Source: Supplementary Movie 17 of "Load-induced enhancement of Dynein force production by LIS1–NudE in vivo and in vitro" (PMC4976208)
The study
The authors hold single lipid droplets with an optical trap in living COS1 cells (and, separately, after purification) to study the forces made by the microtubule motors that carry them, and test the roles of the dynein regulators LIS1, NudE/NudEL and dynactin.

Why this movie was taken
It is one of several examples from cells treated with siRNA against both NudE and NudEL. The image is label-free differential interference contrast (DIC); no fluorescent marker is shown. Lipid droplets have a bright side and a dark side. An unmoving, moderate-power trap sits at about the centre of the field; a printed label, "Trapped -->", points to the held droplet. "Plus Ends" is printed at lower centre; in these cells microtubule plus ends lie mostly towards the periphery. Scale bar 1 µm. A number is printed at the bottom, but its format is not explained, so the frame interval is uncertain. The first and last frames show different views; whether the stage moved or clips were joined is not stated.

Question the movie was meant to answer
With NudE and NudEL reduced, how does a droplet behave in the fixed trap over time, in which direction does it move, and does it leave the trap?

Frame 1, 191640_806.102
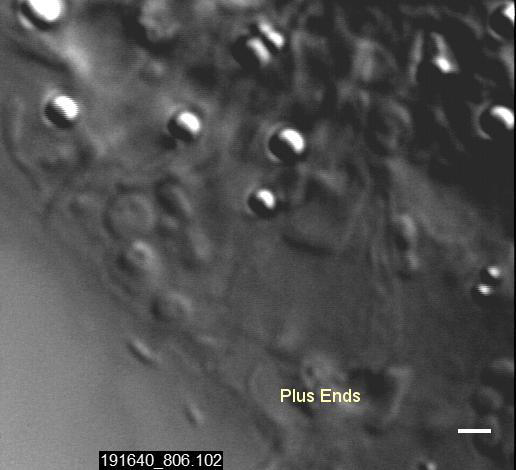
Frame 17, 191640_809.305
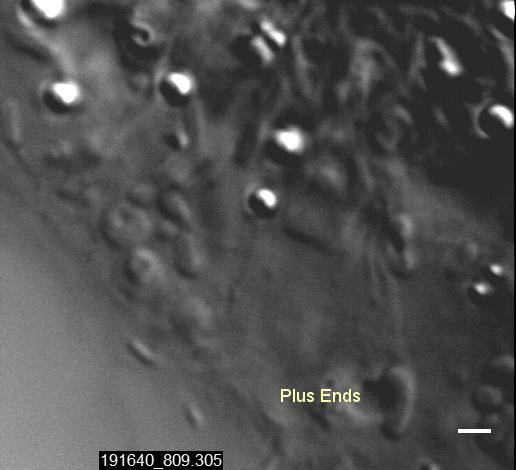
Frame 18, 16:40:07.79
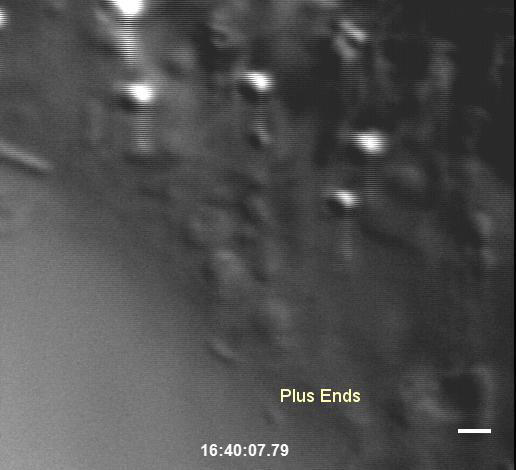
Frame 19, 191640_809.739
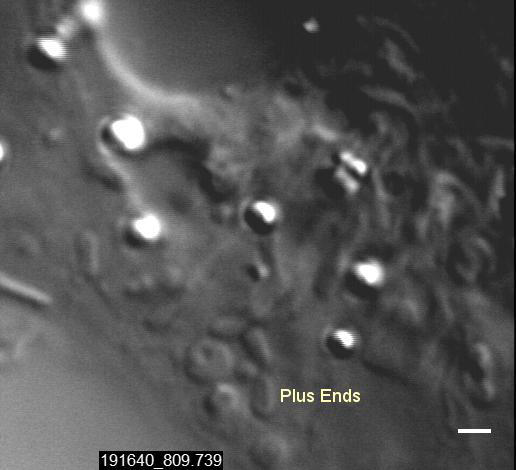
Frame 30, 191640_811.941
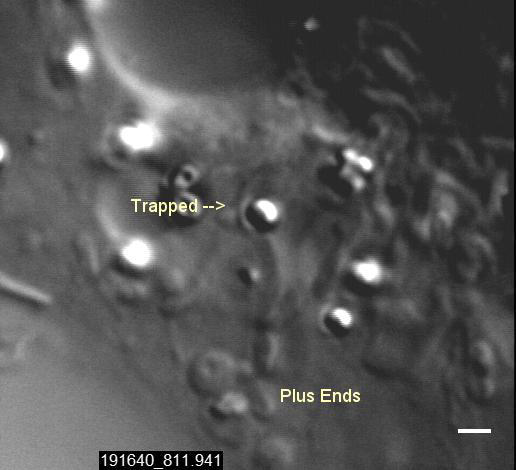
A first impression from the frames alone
The same droplet runs inward about 1.4 µm without load, then never escapes under load. Frames: before capture this droplet runs away from the plus-end side at about 0.8 µm/s. Its spacing to neighbouring droplets through the two field shifts identifies it as the droplet then held. It stays in the trap for about 69 s. Inference: the droplet was motor-competent seconds before capture, so its failure is unlikely to mean it had no motors. This within-cargo contrast suits dynein that can haul at low load but not keep its grip under load. Established: in other work NudE/NudEL brings LIS1 to dynein, and LIS1 prolongs attachment under load. The run was already slowing before the trap took hold, so motors that had detached are a rival explanation.

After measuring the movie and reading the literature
Droplet runs freely inward, then cannot escape trap
In a cell low in NudE and NudEL, one fat droplet that had just run about 1.4 µm inward was caught by a laser trap, made two clear weak inward pulls and did not get out in about 70 seconds, which is the behaviour the paper reports for this treatment.

The deciding test is missing. None of the movies I opened shows a wild-type droplet known to run inward before capture and then challenged by the same trap, and there is no rescue, so the cause is not tested by this movie.

What is seen is sound. One droplet, 1 of 1, runs 1.44 µm away from the plus-end side in 1.8 s (0.80 µm/s) and slows before capture. The cell does not drift. The arrangement of neighbours and a continuous clock identify it with the droplet then held; the view shifts because a motorized stage brings the chosen droplet to the trap (Supplementary Note 1). It stays 69.7 s.

Tracking shows two clear pulls while it is held, of 109-119 and 54-82 nm, each ending in a quick return. I withdraw a third, earlier one: the reference fibre wanders about as much. The pulls make complete absence of motors unlikely, but they point about 50 degrees away from the earlier run, so the droplet may have been on another track.

Other movies: 3 of 3 NudE/NudEL droplets never escape, and 2 of 2 seen before capture ran inward first. Of two wild-type movies, one escapes after about 13 s, detected by the same tracking, and one pulls and falls back without escaping in about 26 s. Both wild-type droplets also moved before capture. Movie 16 goes against a simple loss of grip: its droplet sits 60-100 nm off centre for about 37 s, although its drift reference is imperfect.

The paper already states the main point. It traps moving droplets by design. With NudE/NudEL reduced, first attempts have wild-type-like force, and later attempts neither strengthen nor escape more often (Figs 2g, 2k, 3a, 3c). Supplementary Fig. 2h, i shows comparable traces, and Fig. 6 models the change as more persistent dynein-NudE-LIS1 complexes. PMC6335402 extends it with NudEL replacement.

So the observation is right and the interpretation partly so. Competence at low load followed by failure in the trap fits, but 'cannot keep its grip under load' is too broad: the paper's first attempts are normal and the shortfall is in adaptation. That is taken from its populations; one droplet cannot show it when about 20% of wild-type droplets are also still held at 70 s. What remains new is a small analysis, free speed against later fate in the same droplet, available here for two NudE/NudEL droplets only.

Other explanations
(1) Motors detached just before capture: for, the run slowed to 0.2-0.3 µm/s, and the pulls have another direction; against, two clear inward-side pulls within the hold. 0.15 as main cause. 
(2) Fewer attempts, from slow re-binding, rather than weak grip: for, about 20-30 s of quiet between pulls and intervals that do not shorten in Fig. 2h. Likely contributor, 0.4, not exclusive. 
(3) Chance: about 20% of WT remain trapped at 70 s, and WT Movie 3 does not escape in about 26 s. One droplet cannot exclude it, 0.2. 
(4) Splice, other droplet, drift or trap pull making the run: against; 0.02. 
(5) Excursions from passing organelles or focus: likely enough for frames 20-62; 0.1 for frames 163-175, 0.2 for 270-277. 
(6) Selection: moving droplets are chosen by protocol in every genotype, and 2 of 2 WT movies opened also show motion before capture; this is why the run is there.

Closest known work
Nearest, opened: PMC4976208, the source. Same experiment, same outcome, same design of trapping moving droplets; it lacks only a per-droplet table of free speed against fate. Opened in passages: PMC6335402, same laboratory and droplets, linearly moving droplets trapped, NudEL knockdown with replacement, force and persistence per attempt; no free-speed pairing in the passages I read. Abstracts only: PMC10632352 (Nde1 recruits Lis1 to dynein in vitro) and PMC4674899 (axonal endosomes stalled by a tether). The in vitro LIS1/NudE persistence work, the source's reference 14, was searched for but not found in the open collection; PMC5270543 could not be opened. Left as new: only the pairing of free speed with fate, in 2 droplets.

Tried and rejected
Splice or different droplet. Drift or trap attraction as cause of the run. A run before capture as specific to NudE/NudEL. The early excursion of frames 20-62 as a firm pull: withdrawn, because the reference fibre wanders by a similar amount. Neighbouring organelles as drift references: they move by themselves and several fits hit the search limit; two of three Movie 16 references failed for this reason. Automatic cell-edge direction: failed, giving -141 and -88 degrees at two frames, so 'inward' rests on the printed label and the visible edge. Positive control: the same tracking detects the WT escape in Movie 9 (about 0.87 µm down, 0.92 µm left).

